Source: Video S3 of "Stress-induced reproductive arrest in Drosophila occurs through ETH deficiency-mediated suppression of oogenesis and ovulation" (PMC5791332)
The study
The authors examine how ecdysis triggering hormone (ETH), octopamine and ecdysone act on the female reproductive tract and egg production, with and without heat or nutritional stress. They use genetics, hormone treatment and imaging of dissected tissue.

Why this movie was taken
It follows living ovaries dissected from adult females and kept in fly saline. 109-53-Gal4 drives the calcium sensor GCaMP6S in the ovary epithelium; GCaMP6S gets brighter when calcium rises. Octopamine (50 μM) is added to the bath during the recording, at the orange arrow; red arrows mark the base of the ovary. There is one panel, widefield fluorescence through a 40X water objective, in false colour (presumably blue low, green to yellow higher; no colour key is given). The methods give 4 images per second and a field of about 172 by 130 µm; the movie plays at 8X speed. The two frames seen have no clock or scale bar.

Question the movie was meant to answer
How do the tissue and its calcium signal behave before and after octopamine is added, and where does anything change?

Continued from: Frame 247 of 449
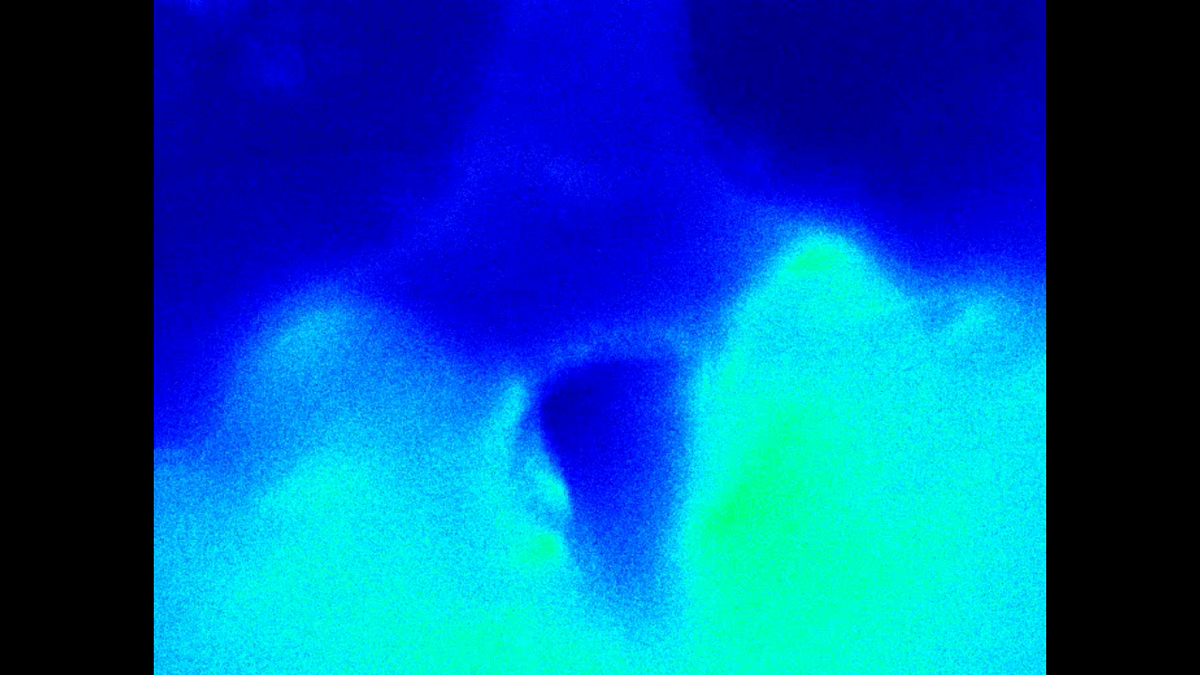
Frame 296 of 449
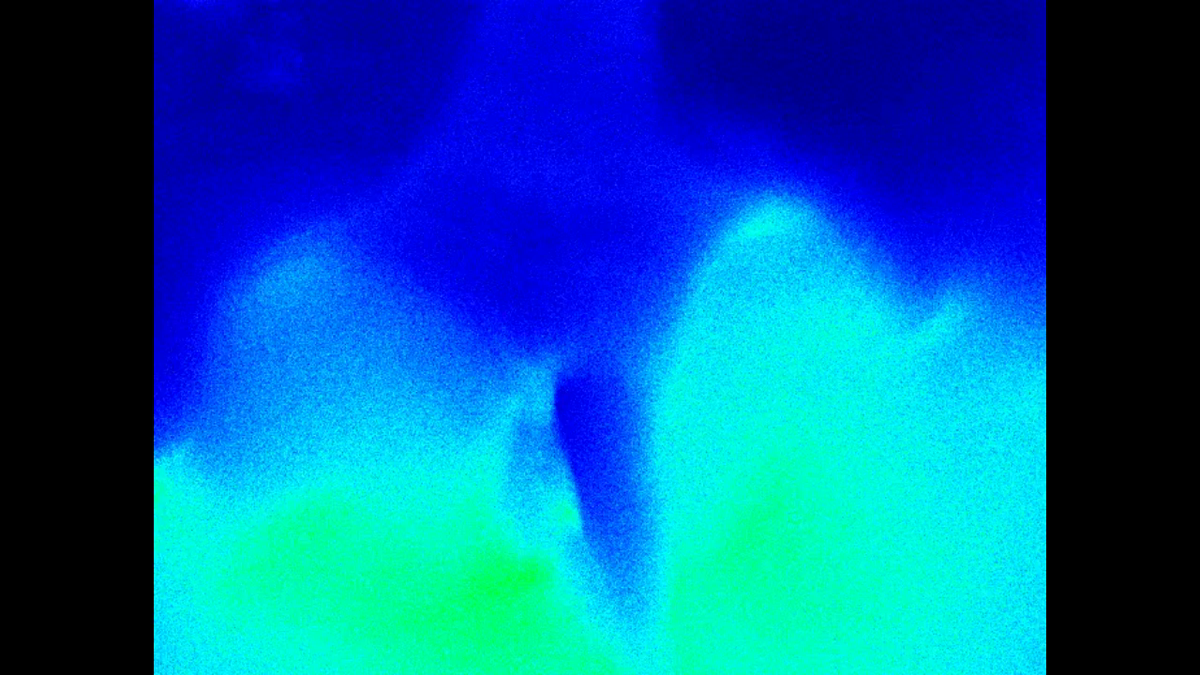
The lobe opposite the shoulder stops firing separate bursts and becomes almost continuously active. From about 30 s after the flash ends to the close of this interval its GCaMP stays raised and flickers roughly every 0.65 s, a repeat rate of about 1.5 per second and close to the limit of what 4 images per second can resolve. Neighbouring bright and dim images show the tissue in almost the same place, so this is best read as rapid calcium spiking, probably in contractile sheath, rather than tissue moving through focus.

The shoulder lobe keeps bursting, about 8 s after its previous onset. As its GCaMP jumps, its crest, which had been advancing, draws back 7–8 µm from the oviduct, and the oviduct edge swings toward that lobe. When the burst has faded, the crest springs forward about 4 µm in the last 0.5 s. The retreat is therefore the shoulder lobe's contraction and the advance follows its release, while the opposite lobe keeps pulling.

Beneath this, the gap narrows from about 28 to 19 µm, mostly because the shoulder wall moves inward, so the base is deforming rather than drifting. The shoulder crest dims, so calcium does not rise evenly across the epithelium. The oviduct stays dim with no visible widening.

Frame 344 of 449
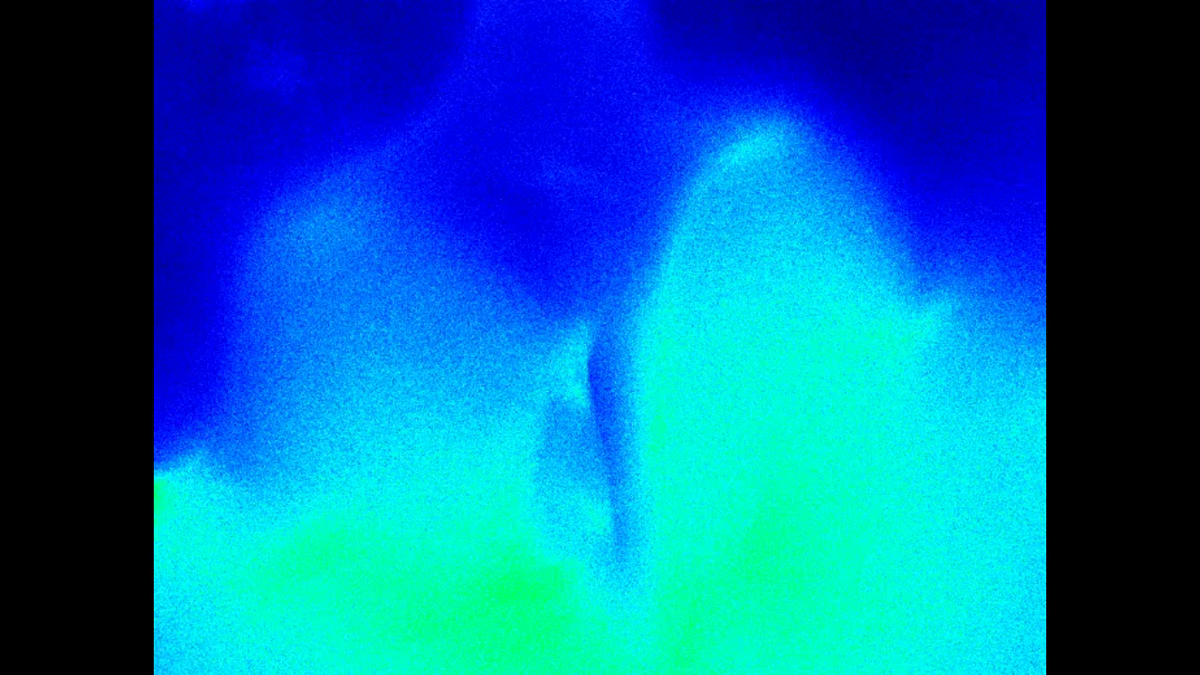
The ovary base has drawn itself close to shut around the gap while both lobes stay active. Over about 12 s the gap narrows from roughly 19 to 9 µm, with the wall opposite the shoulder now advancing too. The opposite lobe moves about 11 µm toward the oviduct, smoothly, and the shoulder crest about 14 µm, in steps. Sustained sheath tension squeezing tissue toward the oviduct is the likeliest cause. The advancing domes could be the ends of ovarioles or eggs being pushed that way, but no outline identifies an egg.

The steps follow the shoulder lobe's calcium. With its GCaMP low, the crest advances about 12 µm in the first 3 s. Its GCaMP then jumps again, about 11.5 s after the previous burst, and the crest drops back 5 µm within about 1 s, before creeping forward once more as the signal fades. This repeats the earlier pattern: the shoulder lobe's contraction retracts its crest, and release lets it advance.

The opposite lobe keeps up its rapid flicker throughout, so its brief dips are gaps between spikes rather than slow cycles. The brightening of the shoulder lobe includes its outer flank, where a closing fold could add signal but would not explain the sudden onset. The oviduct stays dim, and the moving lobes increasingly obscure its edges.

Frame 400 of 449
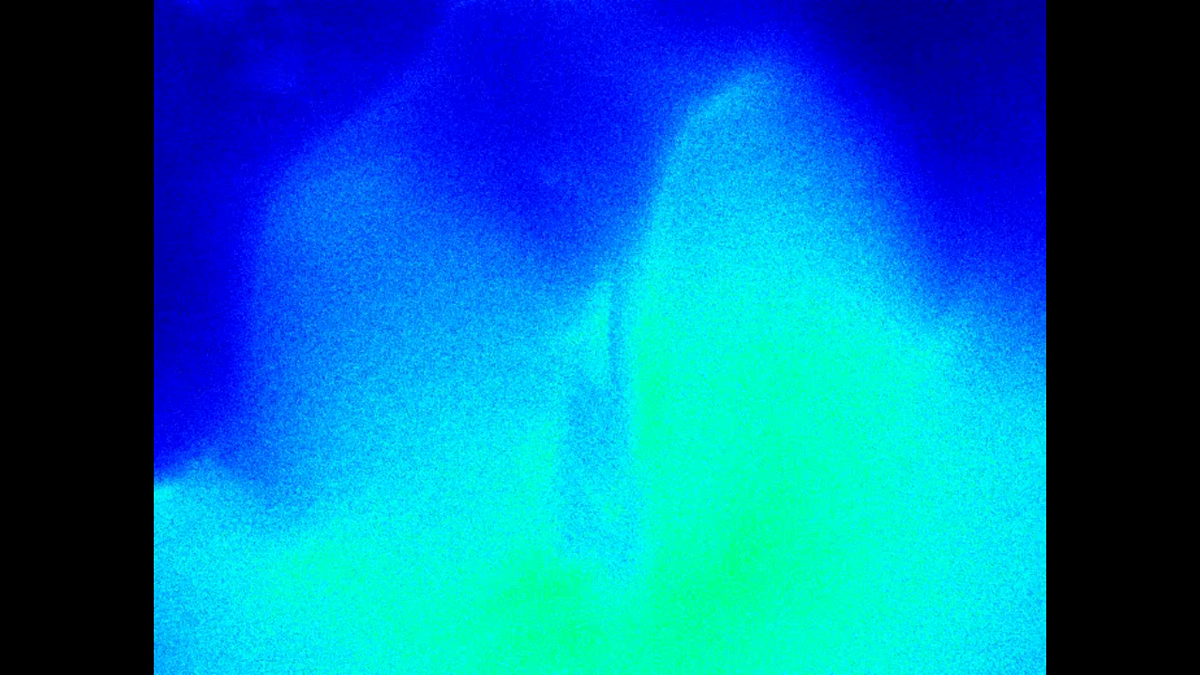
The ovary base is still contracting, with the shoulder lobe bursting on top of a tightening that has almost closed the gap. Its crest first advances about 5 µm toward the oviduct. Then its GCaMP jumps, brightest in the outer flank, about 11 s after the previous burst, and the crest slips back about 5 µm over the next 4–5 s. As the signal fades, the crest climbs again by 8–9 µm, and the next burst is just beginning as the interval ends. Calcium rise and crest retreat thus recur together, which fits active shortening of the shoulder lobe and passive or opposed re-advance. The rhythm persists, slightly slower than the 8–9 s spacing of the first bursts.

The opposite lobe still flickers rapidly from image to image, but its average GCaMP sinks slowly and its forward creep slows to about 6 µm over this interval. Bleaching, tissue leaving focus or waning calcium could each lower it. The two lobes therefore work in different modes, near-continuous spiking on one side and spaced bursts on the other, rather than simply taking turns.

The retreat does not reopen the gap's oviduct end, a slit about 3–4 µm wide, probably because sheath muscle keeps its tone between bursts. The oviduct's flared base is carried out of view, so its relaxation can no longer be judged. No egg can be identified.

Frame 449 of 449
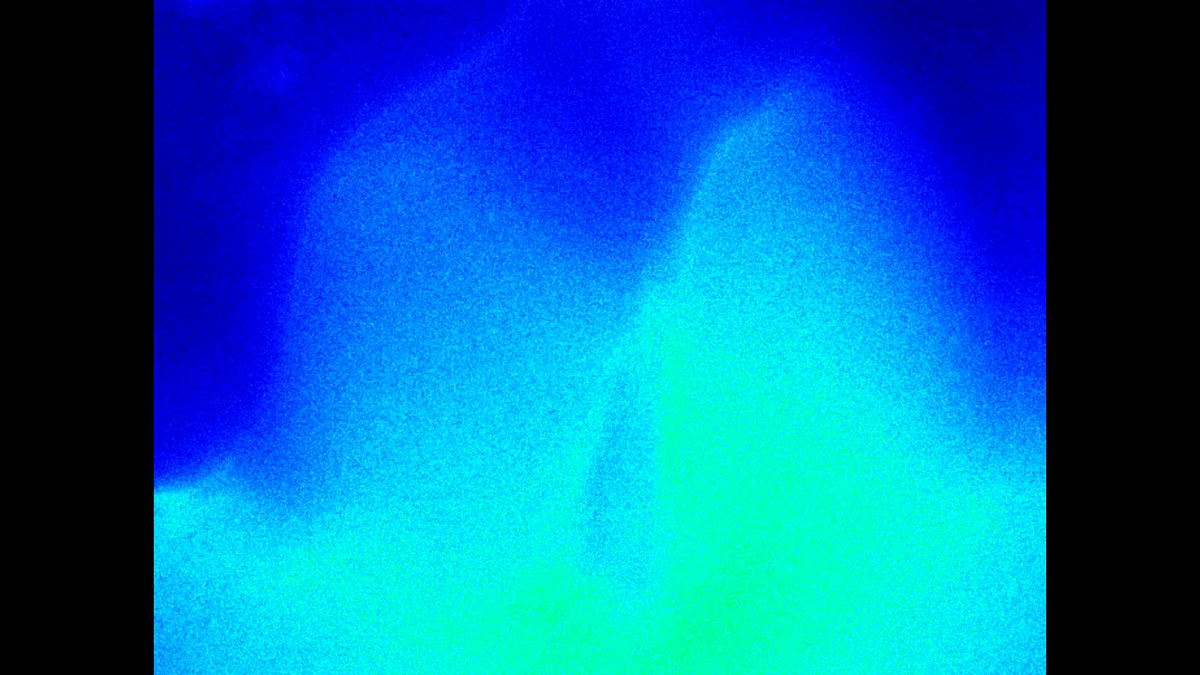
The ovary base is still firing and contracting roughly 80 s after the flash, so octopamine's probable effect outlasts the recording. The shoulder lobe is in a burst as the interval opens, and its crest falls about 6 µm in 2 s. As the burst fades the crest climbs 8–10 µm toward the oviduct over about 7 s. A new GCaMP rise, about 11 s after the last, then comes with another 8 µm retreat. These paired events support calcium-driven shortening of the shoulder lobe, followed by release.

The opposite lobe changes its pattern. Its GCaMP sinks to its lowest level for about 4 s, still with rapid spikes, then recovers while the shoulder lobe is quiet, and falls again near the end. Its near-continuous activity is therefore becoming intermittent, though the fading average could also reflect bleaching or tissue leaving focus.

The slit nearest the oviduct disappears, its walls meeting or blurring together, but a dim pocket about 13 µm wide persists deeper in the base. My last note's 3–4 µm described only that slit. Contraction and local calcium bursting are the clear changes after octopamine; a steady tissue-wide calcium rise, oviduct relaxation and egg release are not shown.

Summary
The ovary base is a muscle-wrapped epithelium that funnels eggs into the oviduct. In other work, octopamine strengthens ovary contractions (PMC1526757) and evokes calcium transients in reproductive muscle (PMC10917510). Bath octopamine bypasses the neurons that normally release it. Times assume four images per second.

For the first 30 s the base spread slowly without contracting, while GCaMP faded and then levelled off. A camera-wide flash at about 30–32 s probably marks drug addition; a brief local response in the lobe opposite the shoulder seems to have followed at once. About 8 s after the flash ended, the shoulder lobe fired a calcium burst, then the opposite lobe, each pulling the gap walls and oviduct toward itself. Shoulder-lobe bursts recurred every 8–9 s, later about every 11 s, to the end at 112 s, each with its crest drawing back from the oviduct. The opposite lobe burst three times, including an initial one soon after the first shoulder burst, and its third burst merged into near-continuous rapid spiking from about 30 s after the flash. Beneath this, both lobes advanced 30–45 µm toward the oviduct and the gap narrowed from about 38 µm until its oviduct end closed. No egg could be identified.

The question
Largely. Before octopamine the ovary base drifts and its calcium signal is quiet (frames 1–120). Afterwards it contracts repeatedly (203, 247, 296, 344, 400, 449) and the gap closes progressively (296–449). Frames 129–147 show a brief pull and relaxation of the opposite lobe, possibly mechanical, then several quiet seconds. Calcium changes too: local bursts with rapid flicker appear in each lobe, and the flicker occurs with almost no tissue movement, so focus cannot explain it. Slower brightness changes are less certain, and no steady tissue-wide rise follows. The oviduct stays dim and does not visibly widen before leaving view. Isolated ovaries can contract spontaneously in bouts 0.3–2.5 min apart (PMC1526757), so one preparation with a 30 s baseline and no saline-only addition cannot prove that octopamine was the cause.

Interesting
1. The two lobes fire separately: one in bursts 8–11 s apart, the other soon almost without pause. They may be independent muscle units, perhaps the two ovaries, each with its own pacemaker. I am confident of the separate timing, less of the anatomy. Image both ovaries with a membrane marker at higher frame rate, then repeat after cutting the connection between them.

2. The shoulder crest retreats when its lobe fires and advances when the lobe goes quiet. Short contractions may hold tissue back while sustained tension squeezes it toward the oviduct. The link to calcium recurs at eight burst onsets; what drives the advance is a guess. Record muscle calcium and force together, and test whether blocking myosin abolishes the advance but spares the bursts.

3. The first clear bursts start 8 s after the flash ends, and the signal flickers about 1.5 times per second. Mixing or receptor signalling may cause the delay, and the true spike rate may be faster than four images per second can show. The delay is clear, its source unknown. Track the bath with a dye, use rapid perfusion and saline-only controls, image faster, and knock down octopamine receptors in muscle or epithelium to find which layer starts the firing.

